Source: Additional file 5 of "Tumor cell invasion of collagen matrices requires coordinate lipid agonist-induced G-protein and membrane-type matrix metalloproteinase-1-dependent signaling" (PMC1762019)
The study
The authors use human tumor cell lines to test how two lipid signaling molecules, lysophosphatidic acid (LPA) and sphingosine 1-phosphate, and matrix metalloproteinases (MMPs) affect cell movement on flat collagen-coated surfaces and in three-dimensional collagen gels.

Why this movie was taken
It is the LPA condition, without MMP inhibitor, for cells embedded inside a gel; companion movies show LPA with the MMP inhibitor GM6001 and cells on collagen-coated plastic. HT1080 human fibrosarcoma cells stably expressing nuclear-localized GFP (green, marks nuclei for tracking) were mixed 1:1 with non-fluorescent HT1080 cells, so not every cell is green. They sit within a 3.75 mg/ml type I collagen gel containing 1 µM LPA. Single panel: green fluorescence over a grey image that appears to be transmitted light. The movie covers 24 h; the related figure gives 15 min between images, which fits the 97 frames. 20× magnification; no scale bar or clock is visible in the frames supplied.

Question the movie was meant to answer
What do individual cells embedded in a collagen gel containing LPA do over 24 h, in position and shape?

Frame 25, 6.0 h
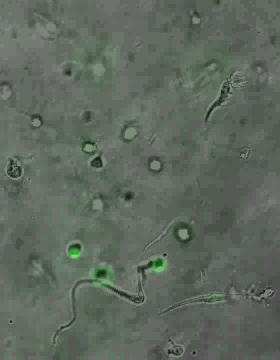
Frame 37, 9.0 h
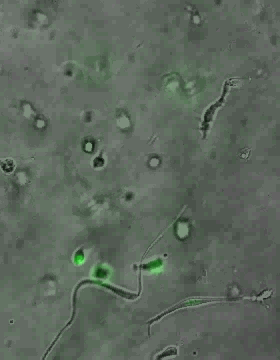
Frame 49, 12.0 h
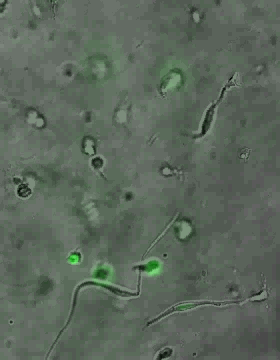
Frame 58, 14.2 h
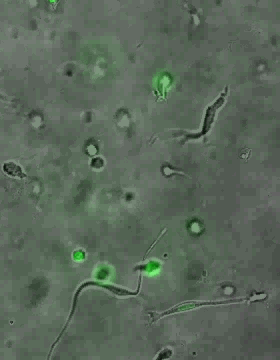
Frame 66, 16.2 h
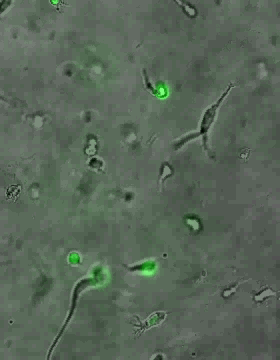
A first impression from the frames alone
A stub stalled for hours at a neighbour's arm lengthens past the crossing once that arm is gone. Seen: from about 6 to 14.2 h the stub tip stays near the crossing while the nucleus creeps slowly toward it. The curved cell's arm disappears by 15.0 h. The stub then becomes a longer taper (15.8-16.2 h), passes the former arm line, is forked at 17.0 h, and is lost by 18.5 h. Inference: the arm may have blocked the stub, either as a physical obstacle or through contact inhibition of protrusion, and its removal released it. Alternatively, the vacated channel offered a new route, or the timing is coincidence. The notes record the crossing and the remaining stub but not its growth after release.

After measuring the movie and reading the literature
Cell stub crossed its neighbour's arm before release
A tumour cell's short stub, thought to be held back by a neighbour's arm, had already poked past that arm and pulled back several times in the six hours before the arm left, so the arm was not a complete block, although the stub's longest reach did come only afterwards.

The deciding tests, depth by z-stack, contact by membrane label and arm ablation, cannot be run on this movie, and there is one cell and one arm withdrawal. So the cause is untested; what can be tested is the timing.

Two human fibrosarcoma cells overlap in a collagen gel. One, with a green nucleus, has a short stub; the other sends a thin upright arm across it. The first reader saw the stub stalled at the arm until the arm left, then lengthening.

The end of that story is real. The arm vanishes between 14.5 and 15.0 h, and the stub then reaches about 19 px past the old arm line at 17-18 h before collapsing by 18.5 h. Against my own reading, this is the farthest sustained reach in the whole movie, at all three thresholds tried.

The stall until 14.2 h is not real. The stub tip lies beyond the intact arm in 12 of 26 frames between 8.5 and 14.75 h (8 to 13 by threshold), in at least four episodes, and withdraws between them. The arm does not move when crossed. This is the reader's own refutation: passage begins before the arm leaves. Only the first 8.25 h show no crossing (0 of 34 frames), and there the dark arm hides the exact tip.

Release does not act at once: the tip does not advance for the first half hour and jumps at 16 h. The nucleus had meanwhile moved about 14 px forward, carrying the base of the stub. From nucleus to tip, the later stub (25 px) is little longer than at 0.5-2.75 h (23 px), though longer than just before release (18 px). With no arm present it then shrinks to about 8 px and other sides protrude.

Protrusions come and go without any arm in one nearby cell and in both cells examined in the inhibitor movie, judged by eye. The stub is blurrier than the arm, which hints at different depths but is weak because it is also thicker. A second cell overlapped by the same neighbour shows no stub just after the neighbour leaves, but had none before.

I infer ordinary protrusion turnover in projection (about 65%). Partial obstruction stays open (about 23%). Contact inhibition is unlikely; HT1080 cells were not repelled by each other in a confrontation culture. The source paper tracks nuclei and does not discuss this. The nearest paper opened, PMC4589685, already quantifies protrusions of embedded HT-1080 cells. The finding is mostly ordinary and scores low.

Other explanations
1. Partial obstruction: short crossings allowed, longer growth limited. For: unique farthest reach 1-1.5 h after release; no crossing in the first 8.25 h; shorter stub just before release. Against: delay, advancing nucleus, comparable early length, later collapse without arm; one event chosen after the fact. About 23%; not excluded. 
2. Contact inhibition of protrusion, released on separation. For: early arrest at the line. Against: repeated crossings with the arm unmoved; HT1080-HT1080 collisions without repulsion in confrontation culture (PMC6589087). About 5%. 
3. Vacated channel used as a route. Against: the stub grows across the old arm line, not along it. About 4%. 
4. Focus change revealing an existing stub. Against: a stationary speck nearby looks equally sharp by eye. About 3%. 
A complete physical block is excluded by the crossings if both lie at the same depth, and is impossible if they do not.

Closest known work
Nearest: PMC4589685 (passages opened): embedded HT-1080 in collagen, counting and orienting protrusions per 90 min across collagen densities. Same: cell line, 3D collagen, dynamic protrusions. Differs: no neighbour-arm crossing. 
PMC6589087 (passages opened): HT1080 repelled by HaCaT epithelial cells but not in homotypic collisions. Same: cell line and contact question. Differs: confrontation culture, not thin arms in gel. 
PMC2927909 and PMC4398973 (search listing only, not opened): contact inhibition and protrusion collapse. 
Left as new: only a single descriptive event, larger reach after an arm left.

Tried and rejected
The first tip detector missed the bulb beyond the arm in frames 36-37 because the arm's halo splits it; replaced by a gap-tolerant one. 'Early' crossings (frames 14-18, 30-32) rejected: the arm position was mismeasured next to a second stub branch. Frames 1-2 give unstable tips, and a 32 px maximum length in frames 3-12 reflects a jumping nucleus centroid. A lone x=110 at frame 70 (lowest threshold) is treated as noise. Automatic measurement of the comparison cell at (168,190) failed, so that comparison is by eye. S1 was too crowded.

